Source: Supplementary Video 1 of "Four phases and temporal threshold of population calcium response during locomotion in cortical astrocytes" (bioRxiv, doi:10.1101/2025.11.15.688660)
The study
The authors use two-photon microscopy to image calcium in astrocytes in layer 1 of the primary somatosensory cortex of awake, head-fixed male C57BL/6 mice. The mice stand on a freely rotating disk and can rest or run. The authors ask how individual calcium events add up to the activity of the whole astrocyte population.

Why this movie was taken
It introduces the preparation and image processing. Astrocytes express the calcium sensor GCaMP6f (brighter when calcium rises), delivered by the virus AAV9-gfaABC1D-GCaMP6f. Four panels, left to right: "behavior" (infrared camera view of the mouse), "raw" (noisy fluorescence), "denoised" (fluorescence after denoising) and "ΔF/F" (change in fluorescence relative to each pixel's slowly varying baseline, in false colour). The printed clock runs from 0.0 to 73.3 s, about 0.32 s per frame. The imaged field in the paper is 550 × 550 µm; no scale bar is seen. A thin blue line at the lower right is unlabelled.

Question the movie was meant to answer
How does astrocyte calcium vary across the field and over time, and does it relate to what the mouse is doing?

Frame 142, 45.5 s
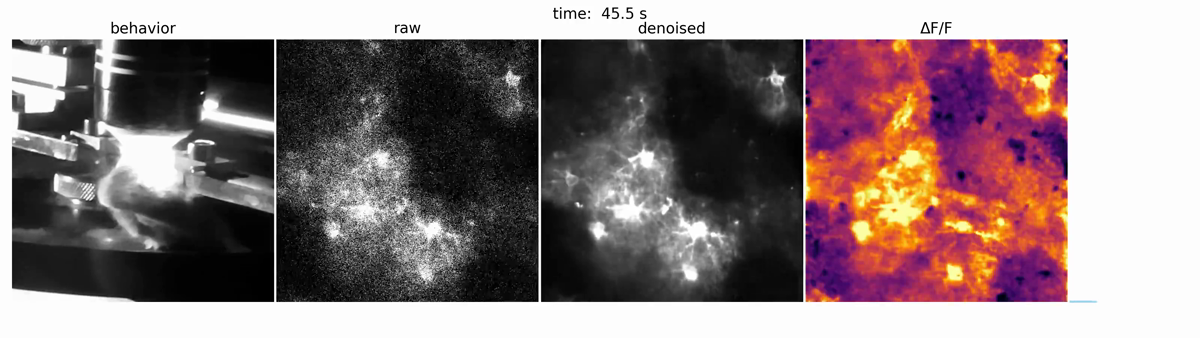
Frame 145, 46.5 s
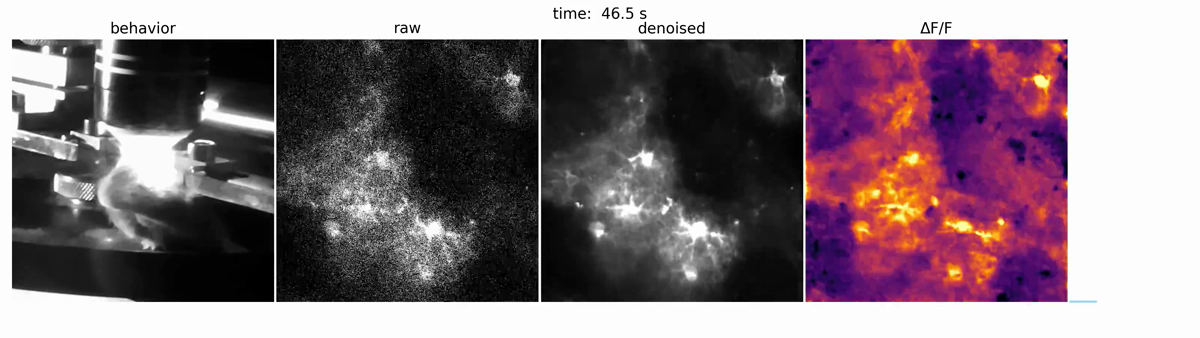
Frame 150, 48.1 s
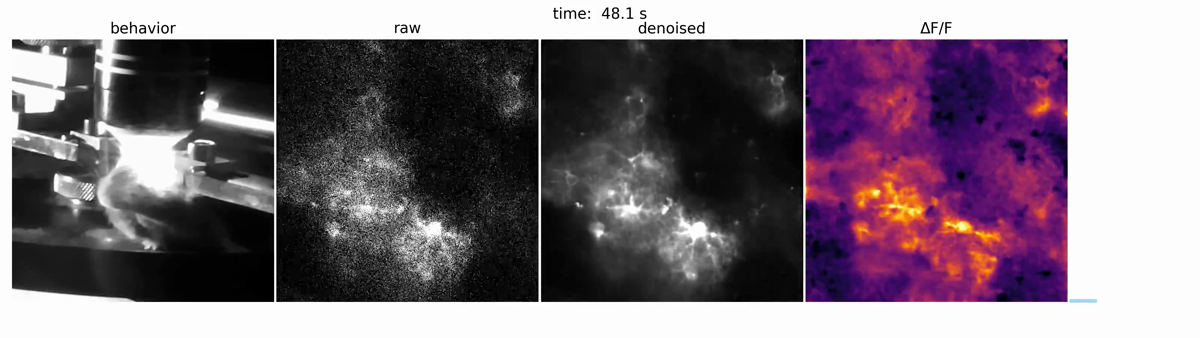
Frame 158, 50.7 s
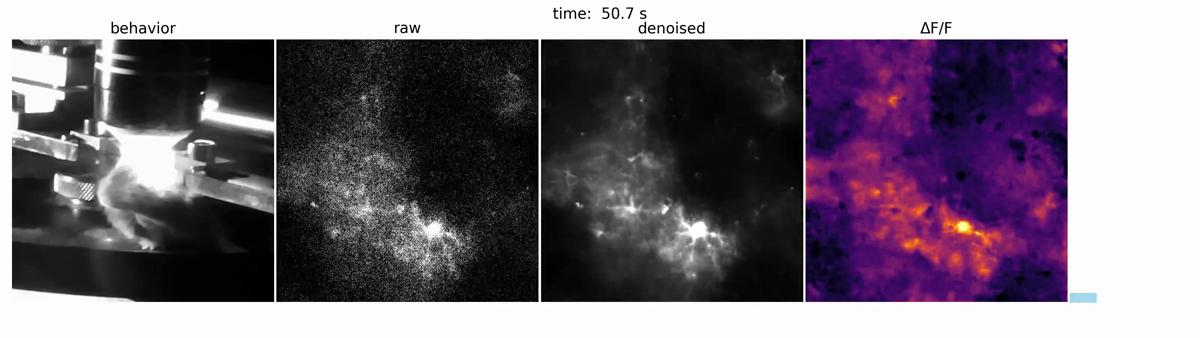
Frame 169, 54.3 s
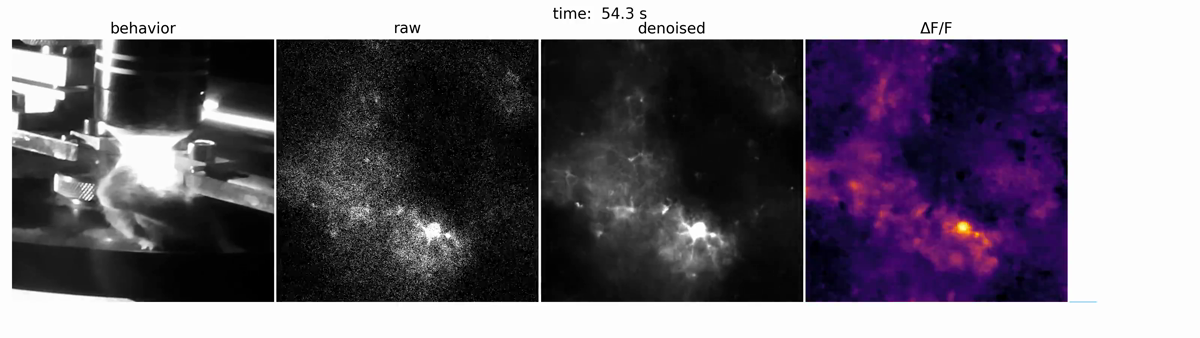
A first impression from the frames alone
The last isolated focus re-ignites a site that had outlasted its surroundings at the end of the run response. Seen: at 45.5-46.5 s a compact round spot stays near the top of the ΔF/F scale while the tissue around it drains. It is no longer distinct by 48.1 s. At 70.7-71.1 s, about 25 s later, the last strong resting event appears at the same place, to within about 2 µm by eye in the close-ups, with a similar size. The notes treated these as unrelated. Inference: one stable microdomain may be active both in the population response and at rest, for example a process with dense IP3 receptors, a favourable ER-mitochondria contact, or a persistently active synaptic partner. Resting and running signals would then share some hardware. A chance overlap is possible but less likely given the small size and close match.

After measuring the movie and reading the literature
One astrocyte spot flares in running and rest
One spot about 8 µm wide beside a large astrocyte in mouse cortex flared with calcium as a run ended and flared again at almost the same place 24 s later at rest, a single example of the paper's own finding that running and resting hotspots tend to coincide.

What must be said first: this is one site, two clear flares and one run. Whether late-clearing sites in general re-fire needs several runs of the same field, which these files do not contain. In the main movie only 1 of the 25 strongest late foci coincides with a fresh post-run event (0.08 expected, p=0.075), and none with a pre-run event.

The recurrence itself is real. In raw pixels a compact spot beside the large star-shaped astrocyte is bright as the run response drains (frames 142-146) and again from frame 220. The two fitted centres lie 2.2 µm apart, with widths of 8.6 and 7.4 µm, on a faint static dot. At peak it stands 17-19 noise SD above its resting contrast. In-plane shift at the rest event is at most a quarter pixel, and other static dots stay flat while this one rises 2.3-fold. Axial motion at this point alone cannot be fully excluded from a single plane.

Two details change. The spot did not simply outlast its surroundings: its local contrast vanished at frames 132-133, then it rose again and fell abruptly at about 46.5-47 s. That looks like a separate pulse, though part of the rise was centred about 6 µm away. And its steady glow in the last frames is not sustained calcium: ΔF/F is frozen while raw and denoised signals decay.

Beyond this site the evidence is modest. Using raw data with static contrast removed, 23 other fresh post-run sites show somewhat higher late contrast than chance (p=0.011), but a brightness-matched ΔF/F test does not reach significance (p=0.14). In Supplementary Video 2, 5 of 25 late foci lie within 4 px of a fresh post-run event (0.67 expected) and 4 of 25 of a pre-run event. Enrichment before as well as after the run fits stable hotspots better than a trace left by running.

The paper already says that hotspots at rest coincide with those in running (Fig 6), describes an afterburst, and proposes organelles, process shape and synapse proximity as causes. An independent visual-cortex study, PMC4632942, found shared evoked and spontaneous hotspots, persisting under tetrodotoxin. What remains is one example with average onset time, unlike the paper's early-onset hotspots, and an end-of-run measure that I did not find in print.

I conclude that a fixed excitable compartment fired twice (about 68%): a new case of a known kind, of low interest. Cell identity and mechanism are untested.

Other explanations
1. Chance overlap chosen after looking: about 10%. For: p=0.075 when all 25 top foci and all 24 fresh events are allowed. Against: the strongest rest event meets the 2nd-ranked focus (top-10 test p=0.03); Video 2.
2. Brighter or better-focused structure that makes any shared cell-wide signal conspicuous: about 15%, overlapping the main reading. For: the site is in the top 1.3% of static contrast; brightness-matched pixels reach its late contrast 4.9% of the time; ΔF/F enrichment without this site is p=0.14 when brightness-matched. Against: brightness alone does not make a sudden local 2.3-fold raw rise; enrichment survives subtraction of static contrast.
3. Local axial motion: about 5%. For: the speed bar shows a small movement at frames 220-224. Against: other static dots do not brighten and the event persists after the bar falls. True local z-motion cannot be measured from one plane; the red channel used for motion correction is not in the movie.
4. Denoiser imprint: about 1% for this site, since raw shows it; larger for Video 2, which has no raw panel.

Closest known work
Nearest: the source preprint 10.1101/2025.11.15.688660 (opened). Same: preparation, rest/run hotspot overlap, candidate mechanisms. Differs: it uses onset latency and quiescence rates, not end-of-run persistence.
PMC4632942 (opened), nearest independent paper: awake mouse visual cortex; hotspots clustered in 36/37 astrocytes, activated and spontaneous maps correlated in 15/37, hotspots persisted under tetrodotoxin in 14/19. Same: fixed sites shared by evoked and spontaneous activity. Differs: visual stimulation, large synchronised trials excluded, no end-of-run timing.
PMC10278990 (opened in passages): earlier locomotion study; scattered rest events and somatic oscillations; rest and run sites not matched in the passages read.
Left as new: one example with average onset and a late pulse, plus an untested suggestion that late foci mark post-run sites.

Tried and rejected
Drift, refocus or global brightening as cause of the rest event (rejected). Early onset explaining this site (not supported). Pre-run events at late foci in the main movie: null in ΔF/F (p=0.31 for 16 sites; p=0.22 for 17 sites) and raw (p=0.10). Early latency at pre- or post-run event sites in the main movie: none, with a trend to LATER onset (p(high) 0.88 for 16 pre-run sites and 0.99 for 38 post-run sites), against the paper's latency rule in this one run; saturated ΔF/F and few events limit this. The first post-run tests (p<0.001) included residual run activity and were replaced by the fresh-event tests. Final ΔF/F plateau as sustained calcium (rejected). Free fits to saturated ΔF/F at frames 132-140 fail, so raw was used. Video 2 decoding failed once from memory and was redone; its colour match is coarser (residual 8.5).

